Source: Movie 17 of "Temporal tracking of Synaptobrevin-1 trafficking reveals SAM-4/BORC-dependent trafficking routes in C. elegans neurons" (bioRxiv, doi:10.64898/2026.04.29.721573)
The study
The authors use the RUSH system in touch receptor neurons of living worms. The synaptic vesicle protein SNB-1 (synaptobrevin) is held in the endoplasmic reticulum by a streptavidin hook until the worm is fed biotin, which releases it. They then film where it goes in the cell body and axon.

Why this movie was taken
It belongs to a test of whether SNB-1 travels via the plasma membrane. The animal is an unc-11(e47) (AP180) mutant, used to block endocytosis from the plasma membrane. One PLM cell body is filmed about 20 min after biotin feeding in an anaesthetised L4 larva. Green is SNB-1::SBP::eGFP; magenta is the lysosomal protein CTNS-1::mCherry; overlap looks white. Single merged panel. The two colours were taken one after the other, at 3.2 frames per second; 311 frames should span about 97 s. Playback is 10 frames per second. Scale bar 5 µm. No clock is printed.

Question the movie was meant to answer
When endocytosis is impaired, do moving SNB-1 compartments in the cell body carry the lysosomal protein at this time after release, or not?

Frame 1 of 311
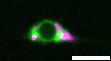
The PLM touch neuron makes SNB-1, a synaptic vesicle membrane protein, in the ER of its cell body, passes it through the Golgi and loads it onto carriers that kinesin-3 (UNC-104 in worms) hauls down the axon. Here a streptavidin hook held SNB-1 in the ER until biotin freed it about 20 min ago, so its route can be followed as a wave. If SNB-1 reached lysosome-related compartments only after visiting the plasma membrane, losing the clathrin adaptor AP180/UNC-11, which helps retrieve synaptobrevin, should keep it out of CTNS-1 organelles.

At this moment the soma still holds much SNB-1. A thin ring surrounds the dark, SNB-1-free nucleus, probably nuclear envelope and ER still emptying, although the plasma membrane lies so close that stranded surface SNB-1, known to build up in this mutant (PMC8082290), could add to it. Brighter pools on both sides are probably Golgi or dense ER. CTNS-1 marks a large cluster in the tapered end, where a barely visible process seems to leave, an elongated body beside the nucleus, and a smaller body plus a faint patch at the opposite end. SNB-1 overlaps CTNS-1 at the nuclear-facing edge of the large cluster and on one side of the small body, but its brightest points lie about half a micrometre from those of CTNS-1, so neighbours could overlap without sharing a membrane. Joint movement of both proteins would be stronger evidence, and one frame cannot show it.

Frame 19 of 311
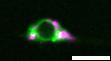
A CTNS-1-bearing lysosomal organelle is changing shape beside the nucleus. For about the first 2 s it stays compact. Then, within less than 1 s, CTNS-1 reaches about 1.3 µm farther over the nucleus as a thin arc, stays extended for about 2 s, and shortens again in well under 1 s, leaving only a faint remnant near the organelle. The speed and the curved path suggest a membrane tubule pulled out along microtubules, probably by kinesin, then released or drawn back as dynein or membrane tension wins. A small separate lysosome sliding past, or a tubule tilting in and out of focus, is also possible, since the arc looks uneven and partly beaded.

The arc looks pale because CTNS-1 lies over SNB-1 already present in the nuclear rim. SNB-1 there stays at the same level while CTNS-1 rises several-fold, so the arc brings no detectable SNB-1 with it and is not evidence of a shared moving carrier. The main SNB-1 pools and their overlap with CTNS-1 in the large cluster and the small body at the opposite end persist, as expected over under 6 s.

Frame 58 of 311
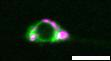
The lysosomal system keeps remodelling on both sides of the nucleus, and a faint SNB-1 carrier sets off along the process without CTNS-1. Over about the first 4 s, CTNS-1 again reaches over the nucleus, and this time the arc persists for at least 8 s, which fits a tubule repeatedly pulled and released by motors. By the end CTNS-1 is concentrated at the top of the nucleus and on its flank with a thinner link between, so the tubule may be beading, or two lysosomes may lie end to end. SNB-1 in the rim beneath it does not rise.

Meanwhile the cluster's tail toward the process shortens steadily and the cluster rounds up, probably by dynein-driven or elastic retraction. From about 8 s on, a dim SNB-1 spot creeps from just beyond the cluster outward by about 1 µm, at roughly 0.25 µm/s. No CTNS-1 accompanies it, so it is probably a synaptic vesicle precursor already free of lysosomal protein, moved by UNC-104.

At the opposite end, a small spot on the shoulder of the nucleus becomes compact in both proteins after about 4 s, then looks stretched again by the end. Because SNB-1 forms its own local peak there, it is a good candidate shared compartment, although it moves only a few tenths of a micrometre.

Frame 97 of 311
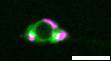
The lysosomal arc parts abruptly from the large cluster. After staying joined for about the first 3 s, its flank end withdraws over about 2 s, leaving a gap of SNB-1 signal with little CTNS-1. CTNS-1 gathers at the top of the nucleus in two uneven lobes, then over the next several seconds becomes a single smooth band that slides partway back along the flank. The quick release fits a tether that gave way or a motor that let go; one flexible lysosome tugged along the nuclear surface is likely, though two lysosomes passing in depth could look similar. SNB-1 shows no matching redistribution, so this mobile lysosome carries no detectable SNB-1 cargo.

The SNB-1 spot in the process speeds up early in the interval to about 1 µm/s and runs at least 3 µm farther out, without CTNS-1. This fits kinesin transport of an SNB-1-only carrier.

At the opposite end, the mixed shoulder spot sinks toward the SNB-1 pool and fades in both proteins together by about 8 s. Then, for 2–3 s, the small lysosomal body puts out a short bud away from the nucleus in which CTNS-1 and SNB-1 both rise. These two small compartments are the best shared candidates so far, although the bud does not detach. The cluster becomes a tilted oval whose SNB-1 overlap stays on the nuclear side.

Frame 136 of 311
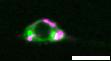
The mobile lysosome over the nucleus is again joined to the cluster, or nearly so. Within about 2 s a thin strand bridges the gap, which makes a permanently separate organelle less likely. Over 12 s CTNS-1 shifts to the flank, spreads, splits into two lobes and ends as a band, and from about 8 s a thin CTNS-1 strand also runs over the top of the nucleus to its far shoulder and stays. This back-and-forth fits a beaded tubule with contents sliding between swellings, though lysosomes lined up end to end remain possible. The strand to the far shoulder looks pale, but SNB-1 there was already present and does not rise when CTNS-1 doubles, so the rim beneath explains the colour.

At the opposite end, a compact SNB-1 pool, probably Golgi, sits beside a CTNS-1 body, with overlap only between them. Their centres stay about half a micrometre apart, which suggests neighbours rather than one shared compartment.

Around 6–8 s into the interval, the cluster extends a pale tip toward the process, then a faint CTNS-1-bearing spot sits about 1 µm farther out for some 4–5 s, dimming at the end. It is probably a lysosomal carrier or the swollen end of a thin tubule. SNB-1 at that place stays at its earlier faint level, so cotransport is not detected.

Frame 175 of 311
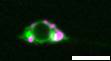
The lysosomal tubule over the nucleus is thinning into beads. Over the first 4 s, its thick band of CTNS-1 dims and resolves into two beads joined by a fine strand that continues to the cluster. Lost CTNS-1 may have flowed into the cluster or slipped out of focus; the cluster is too bright and changes too little in size to tell. Beads on a strand favour one pearled tubule, though a row of small lysosomes could look alike. About 10 s in, the upper bead shifts over the top of the nucleus and CTNS-1 gathers in a patch on the far shoulder. Two seconds later the beads are nearly back, but the far patch stays. It looks pale because SNB-1 lies in the rim there; that SNB-1 does not rise with it.

Toward the process, the cluster slowly puts out a tip from about 4 s, and by about 9 s a CTNS-1 swelling lies about 1 µm beyond the cluster. It disappears within about 1 s, at the same time as the beads shift, leaving a short SNB-1-only stub in the neck. SNB-1 did not increase where the swelling lay, so it is mainly a lysosomal tubule or carrier that was withdrawn or left focus.

At the opposite end, the SNB-1 pool and CTNS-1 body remain neighbours. A faint CTNS-1 spot shows just outside the soma for about 2 s early on.

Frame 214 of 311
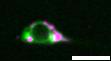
The large cluster sends a CTNS-1 tail toward the process while an SNB-1-only carrier departs past it. The cluster is blunt for the first 2 s, with only dim SNB-1 beyond it. By 4 s a faint pale tail appears, by about 6 s CTNS-1 tapers into it, and the tail then stays extended, about 1 µm long, to the end. Kinesin probably pulls out this membrane.

The tail looks pale because SNB-1 already lay in the neck before it came, probably in ER or plasma membrane. As the tail extends, CTNS-1 there rises several-fold but SNB-1 only slightly, no more than colour bleed in the recording could produce. So it does not show that the two proteins move together.

At about 4 s, just as the tail starts to form, one or perhaps two faint SNB-1 spots leave its tip and run about 3 µm along the process in 4–5 s, roughly 0.7 µm/s, with no visible CTNS-1. SNB-1 therefore exits this soma despite impaired AP180, in carriers that seem to have excluded the lysosomal protein.

Over the nucleus, the beaded CTNS-1 tubule largely holds its place, with the lower bead lengthening late, and the CTNS-1 patch on the far shoulder of the nucleus persists throughout.

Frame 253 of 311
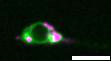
The lysosomal tail reaching into the process is probably being drawn out and thinned, though no CTNS-1 carrier is seen to break free. Over about 4–6 s its attachment to the cluster thins, leaving a faint swelling beyond the tip; by 8 s it looks joined again, and by 12 s a dim smear reaches about 2 µm out. This fits motor pulling against a membrane tether, or a carrier wavering near the cluster. The tail often stays pale, but SNB-1 in the neck keeps much the same level as CTNS-1 changes, and the final smear is CTNS-1 without added SNB-1. About 9–11 s in, another faint SNB-1 spot without CTNS-1 runs outward along the process at about 1.3 µm/s.

On the far shoulder of the nucleus, the long-standing CTNS-1 patch shifts outward within 2 s and then vanishes in less than half a second, about 3 s into the interval. SNB-1 in the rim there barely falls, so the patch was mainly lysosomal membrane passing over SNB-1, not a shared carrier. The beaded lysosomal tubule stays in place, its beads merging into a band.

At the opposite end, the SNB-1 pool and CTNS-1 body remain neighbours, and a faint CTNS-1 spot comes and goes just outside the soma, becoming steadier over the last 3 s.

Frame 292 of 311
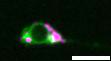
The lysosomal tail withdraws toward the large cluster, so the carrier I suspected was pinching off is not seen leaving. A dim CTNS-1 smear reaches about 2 µm into the process for the first 7 s or so, with no clear SNB-1 increase along its outer part. It then vanishes in less than 1 s. By 8 s only a short, pale tail remains close to the cluster, and by 12 s it is a CTNS-1-rich nub with SNB-1 just beyond it. Dynein or membrane tension probably won, though departure of the outer part out of focus is possible.

A faint SNB-1 spot with no evident CTNS-1 stands about 4 µm beyond the cluster for the last 2 s. It is probably another SNB-1 carrier, pausing, since it hardly moves.

At the opposite pole, a small CTNS-1 spot sits just outside the soma for about 11 s, with little SNB-1, and is gone by the end. It may be a lysosome paused at the mouth of PLM's other process.

The tubule on the nuclear flank broadens its link to the cluster over the last few seconds, favouring membrane continuity over separate lysosomes. A faint mixed patch appears over the nucleus by 10 s, but barely moves.

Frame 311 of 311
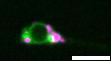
The lysosomal tubule on the nuclear flank is beading again. Its link to the cluster stays broad for about 4 s, then narrows over the last 2 s, leaving a compact CTNS-1 bead joined by a thinner neck. The broadening was therefore brief, and touching lysosomes remain possible.

Toward the process, the cluster's nub briefly looks almost separate at about 2 s, then rejoins as a blunt, mostly CTNS-1 lobe. Faint SNB-1 lies just beyond the nub, next to the CTNS-1 rather than within it. The distant SNB-1 spot leaves its place within 1 s; SNB-1 signal then appears a little under 1 µm farther out, so the carrier probably resumed moving away from the soma, still without CTNS-1.

Beside the nucleus, an SNB-1 pool, probably Golgi, still borders the cluster with a narrow strip of overlap. Their centres have stayed about 0.6 µm apart, so contact or partial sharing could produce this.

Overall, SNB-1 and CTNS-1 overlap persistently despite impaired AP180, but the large moving lysosomal arc and tail carried no detectable SNB-1, and the SNB-1 carriers seen leaving carried no visible CTNS-1. A small spot and bud at the opposite pole were the best shared compartments. This is compatible with SNB-1 reaching lysosomal compartments without plasma-membrane retrieval, but this cell alone does not prove it.

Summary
In this PLM soma, SNB-1 released from the ER about 20 min earlier still marks a nuclear rim, probably nuclear envelope/ER with some plasma membrane, and brighter, probably Golgi pools. CTNS-1 marks lysosome-related organelles beside them. Over about 97 s, the SNB-1 pools largely hold their places while the lysosomal membranes remodel, probably through opposing kinesin and dynein pulls.

CTNS-1 arcs over the nucleus at about 2.5 s, holds for 2 s and snaps back. It returns by about 9 s, parts from the large cluster within 2 s at about 22 s, and is rejoined by thin strands from about 32 s. It is beaded at 54 s, band-like at 79 s and beaded again at the end. A CTNS-1 patch on the far shoulder of the nucleus lasts from about 52 to 69 s. This fits one flexible tubule or several touching lysosomes.

Toward the process, the cluster puts out CTNS-1 tails at about 37–42 s and 46–53 s, and a longer-lived one from about 60 s, which reaches about 2 µm by 79 s and collapses at 87 s. None is seen detaching. Faint SNB-1 spots without CTNS-1 do travel away from the soma, at about 14–21, 59–65 and 75–78 s, at roughly 0.7–1.3 µm/s once moving fast.

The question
Partly. With AP180 lost, SNB-1 and CTNS-1 still overlap, but most movement seen here is of one protein at a time. The best shared compartments are small and at the pole opposite the large cluster: a spot on the nuclear shoulder that peaks in both proteins and fades in both (frames 31–84), and a bud in which both rise for 2–3 s (about 84–92). Neither travels far. The arc, the far-shoulder patch and the tail look pale because they pass over SNB-1 already there: SNB-1 barely changes when CTNS-1 arrives or leaves, no more than colour bleed in the recording allows. SNB-1 carriers in the process show no CTNS-1, though they are so faint that a little could be missed. Persistent overlap at the cluster's nuclear-facing edge (frames 1–311) may reflect contact. In wild-type PLM, most CTNS-1 compartments moving in the process carry another synaptic vesicle protein, SNG-1 (PMC11081264). The result is compatible with a route that bypasses the plasma membrane, but residual endocytosis is untested and one cell proves little.

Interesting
First, SNB-1-only carriers leave the soma at this early time (frames 44–70, 188–208, 242–250). They may be synaptic vesicle precursors already sorted from lysosomal protein. I am confident of the outward tracks at frames 44–70 and 188–208, less of the third and of the absence of CTNS-1. Brighter simultaneous two-colour imaging of the process, in unc-104 and AP-3 mutants, would test their motor and their sorting.

Second, the lysosomal arc repeatedly beads, bridges and spreads along the nucleus, and at about 53 s its beads shift just as the tail in the process disappears. It could be a pearling tubule under shared tension. I am confident of the shape changes, less of continuity; a focus shift could mimic the coincidence. Photobleaching one bead, or photoactivating CTNS-1 there, would test exchange.

Third, at the pole opposite the large cluster, SNB-1 and CTNS-1 lie as adjoining bodies about half a micrometre apart throughout, and a CTNS-1 spot recurs just outside the soma, staying from about 75 to 90 s. This could be a Golgi–lysosome contact feeding traffic into PLM's short posterior process. The adjacency and the spot are fairly certain; contact, transfer and entry into a process are guesses. A Golgi marker and a membrane marker would test them.

